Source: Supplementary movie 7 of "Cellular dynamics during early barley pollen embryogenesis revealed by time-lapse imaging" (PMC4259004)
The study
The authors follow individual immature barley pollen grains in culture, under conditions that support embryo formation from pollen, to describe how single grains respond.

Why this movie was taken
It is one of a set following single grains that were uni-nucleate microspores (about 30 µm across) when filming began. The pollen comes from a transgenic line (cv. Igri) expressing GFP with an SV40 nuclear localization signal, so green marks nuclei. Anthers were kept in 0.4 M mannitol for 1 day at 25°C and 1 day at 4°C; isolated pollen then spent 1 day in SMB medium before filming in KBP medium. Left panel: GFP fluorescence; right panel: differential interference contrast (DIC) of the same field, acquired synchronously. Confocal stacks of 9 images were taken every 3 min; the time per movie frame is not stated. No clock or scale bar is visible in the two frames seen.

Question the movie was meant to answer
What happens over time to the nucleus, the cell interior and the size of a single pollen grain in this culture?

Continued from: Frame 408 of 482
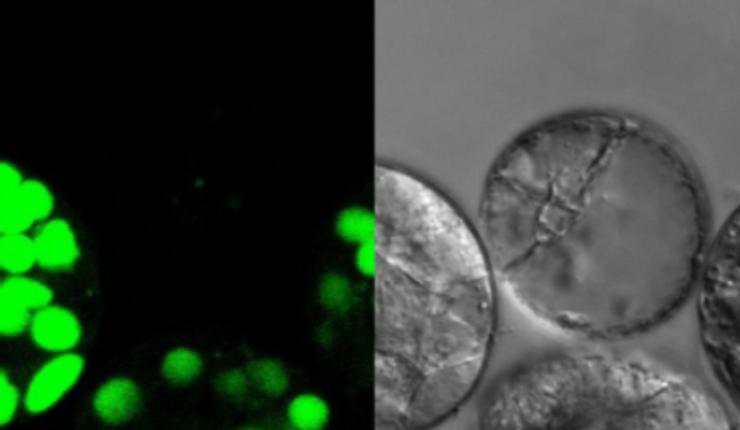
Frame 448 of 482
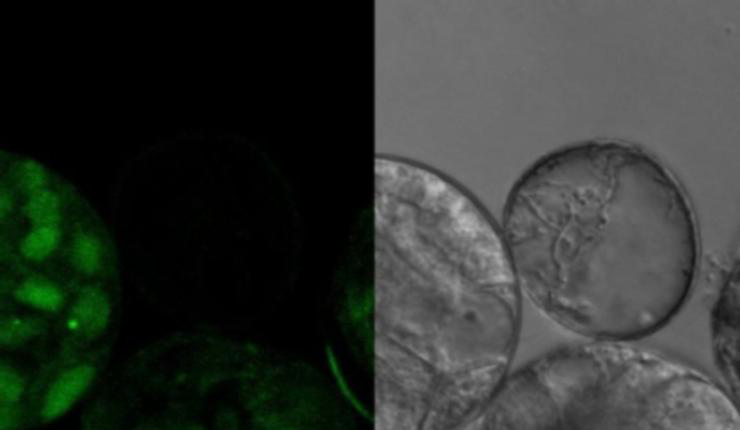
The neighbours, until now active, fail late. The left grain's nuclei first become rougher and more angular while still bright, and then NLS-GFP falls in all of them over about six frames, leaving pale, blurred nuclei against a more visible haze. The right grain's nuclei fade first and the lower grain's fade alongside, to mainly diffuse signal. Simultaneous mitosis across grains is unlikely, and the left grain's nucleolus-like body and walls are still visible in DIC while the fall proceeds. The central grain's faint wall signal does not fall with the nuclei, so lower detection alone fits poorly. Leaking nuclei or failing import in dying cells, perhaps from imaging or culture stress, could explain it, though GFP quenching or acidification of the cytoplasm is possible.

The central grain shrinks. Its diameter loses about 10% over several frames while the outline still looks blurred as before, then a few per cent more across a refocus and after it, about 15% in all. As the shrinkage begins, the nearly straight partition buckles into a wavy, vesiculated mesh, which weakens my misplaced-wall reading and favours collapsed cytoplasm pulled in with the wall. An inert grain shrinking shortly before its live neighbours fail suggests a culture-wide change, possibly osmotic, but nothing here measures that.

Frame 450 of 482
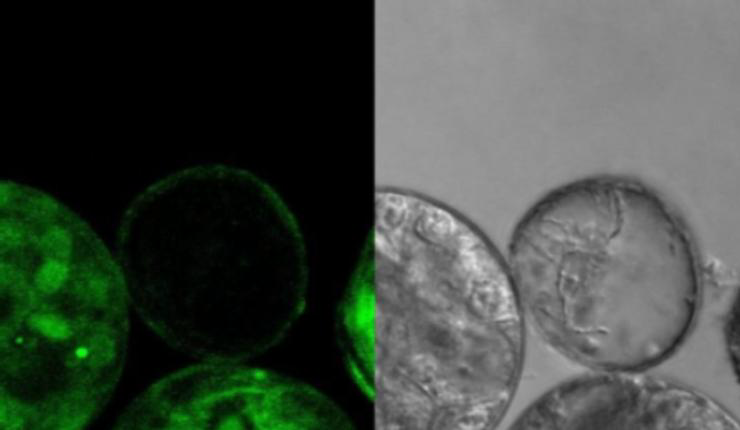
The left grain's nuclei remain depleted of NLS-GFP, and nothing in this short step restores them. One fluorescence image between shows saturated nuclei again in the left, right and lower grains, but it reproduces the pattern from before the fading while DIC has moved on, so it is probably an image out of sequence rather than refilling. Setting it aside, the left grain keeps only pale nuclei in haze, and the lower and right grains show mainly diffuse and edge signal. This leaves failing import or leaky envelopes in dying cells as the best reading, without proving death. The field is also repositioned and refocused here, so the brighter haze and the new round bodies in DIC belong partly to a new section. A compact GFP spot beside one dim nucleus is present before and after, so it is probably a stable aggregate that brighter signal had masked.

The central grain remains an inert shell. Its wall signal reappears without any nucleus, fitting autofluorescence. The partition's thinner, more angular edge probably reflects the new section, so whether it is wall or collapsed cytoplasm stays open. A vesicle persists near the wall, and the diameter shows little further shrinkage.

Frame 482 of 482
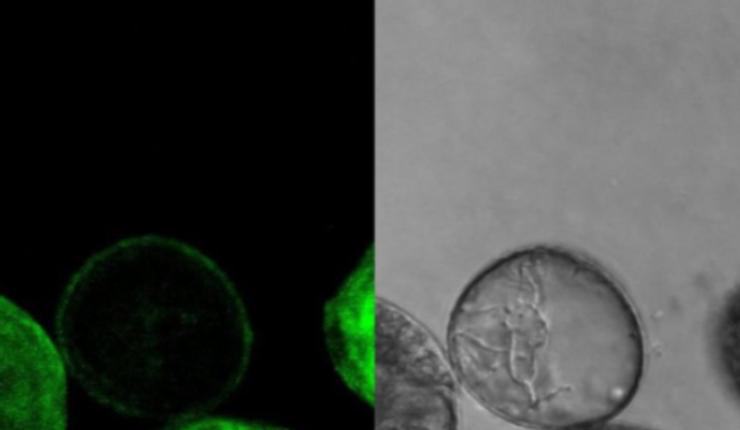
The central grain ends the movie as an arrested shell without a nucleus. Its wall bump, the partition's base and the vesicle by the wall all turn together through about 20 degrees, so the grain rolls passively as a unit. The vesicle no longer wanders and may have stuck to the wall or residual cytoplasm. DIC shows the partition as a branched mesh around angular compartments, with only faint, diffuse signal along it. Stalled, collapsed cytoplasm fits this better than a proper cross-wall, but a wall marker would be needed to decide. The diameter falls only about another 3% early on and then holds, so the grain has settled at its smaller size.

The left grain loses its last visible nuclei within a few frames, leaving a few bright specks, and then a nearly uniform signal rises. Because the right grain and the central wall stay visible, lower detection alone explains this poorly, and it continues the loss of nuclear GFP that was already under way. Death of that grain is likely, but it turns and mostly leaves view, so its fate stays open.

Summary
A microspore keeps its single nucleus in thin cytoplasm around a large vacuole; stress can redirect it from pollen development to repeated division. NLS-GFP marks nuclei that still import. No clock is visible, so times are frame numbers. One lineage in the left grain divides twice about 31 frames apart (frames 137 and 168), far too fast at 3 min per frame, so frames are probably much further apart and the movie probably spans days; barley cultures reach multicellular proembryos inside the exine about 4 days after stress (PMC6019037). The central grain carried one intact nucleus around its cortex (frames 1-79). Between frames 88 and 107 this nucleus dimmed, by frame 109 it had released GFP into the cytoplasm, and from frame 113 more than a dozen small bodies appeared. These were reduced to about three by frame 200, then faded to specks by frame 329. Cytoplasm gathered on one side as a mesh that persisted beside the vacuole, and no nucleus re-formed. Meanwhile the left neighbour divided repeatedly (frames 137-139, 168-170, 302-305, 335-342, 371-386). From frame 442 all neighbours lost nuclear GFP within about six frames. Single bright fluorescence images at frames 243, 250 and 449 match earlier frames and are out of sequence.

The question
The movie answers most of this. The nucleus clearly migrates, loses its integrity and is never rebuilt (frames 1, 109, 139, 268, 482), so this grain does not become an embryo here; the movie's caption calls its course non-embryogenic. Slow dimming and scatter, unlike the neighbours' one-step mitoses, favour break-up in a failing cell, although failed mitosis is not excluded. The interior changes from a smooth, vacuolated state to a one-sided mesh of strands and angular compartments (frames 139-482), probably collapsed cytoplasm, although misplaced wall remains possible. Diameter rises by about 5-8% over the first 300 frames and holds to about frame 430. It then falls by about 10% by frame 439, before a refocus, and by nearly 20% by frame 460, so the shrinkage is probably real. When the cell died cannot be fixed.

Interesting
1. The nucleus travelled along the cortex but was not seen to settle centrally before failing (frames 16-107). In wheat, movement of the nucleus to the centre, with strands dividing the vacuole, marks embryogenic reprogramming (PMC7693754), so this grain may never have been reprogrammed. Movement is fairly sure, the link to fate is a guess. Test: track many grains, with actin and microtubule inhibitors.

2. The nucleus became many GFP bodies that then dwindled (frames 107-200). They could be death-related fragments, GFP vesicles or micronuclei. Autophagy contributes to stress-induced death of barley microspores (PMC6019037), so autophagic bodies are one guess. The breakup is sure, its cause is not. Test: histone, tubulin and ATG8 markers, a viability dye, and a wall stain for the partition.

3. The left grain's nuclei divided out of step, with local GFP release beside intact nuclei (frames 302-400). The divisions are sure, because release is followed within a few frames by two nuclei; that they sit in separate walled cells is fairly likely. Test: full 3D imaging with plasma-membrane and wall markers.

4. The inert central grain began to shrink about ten frames before the neighbours lost nuclear GFP (frames 432-448). A shared change in the medium, perhaps osmotic, would link them, but this is a guess. Test: monitor medium osmolarity and compare unilluminated wells.

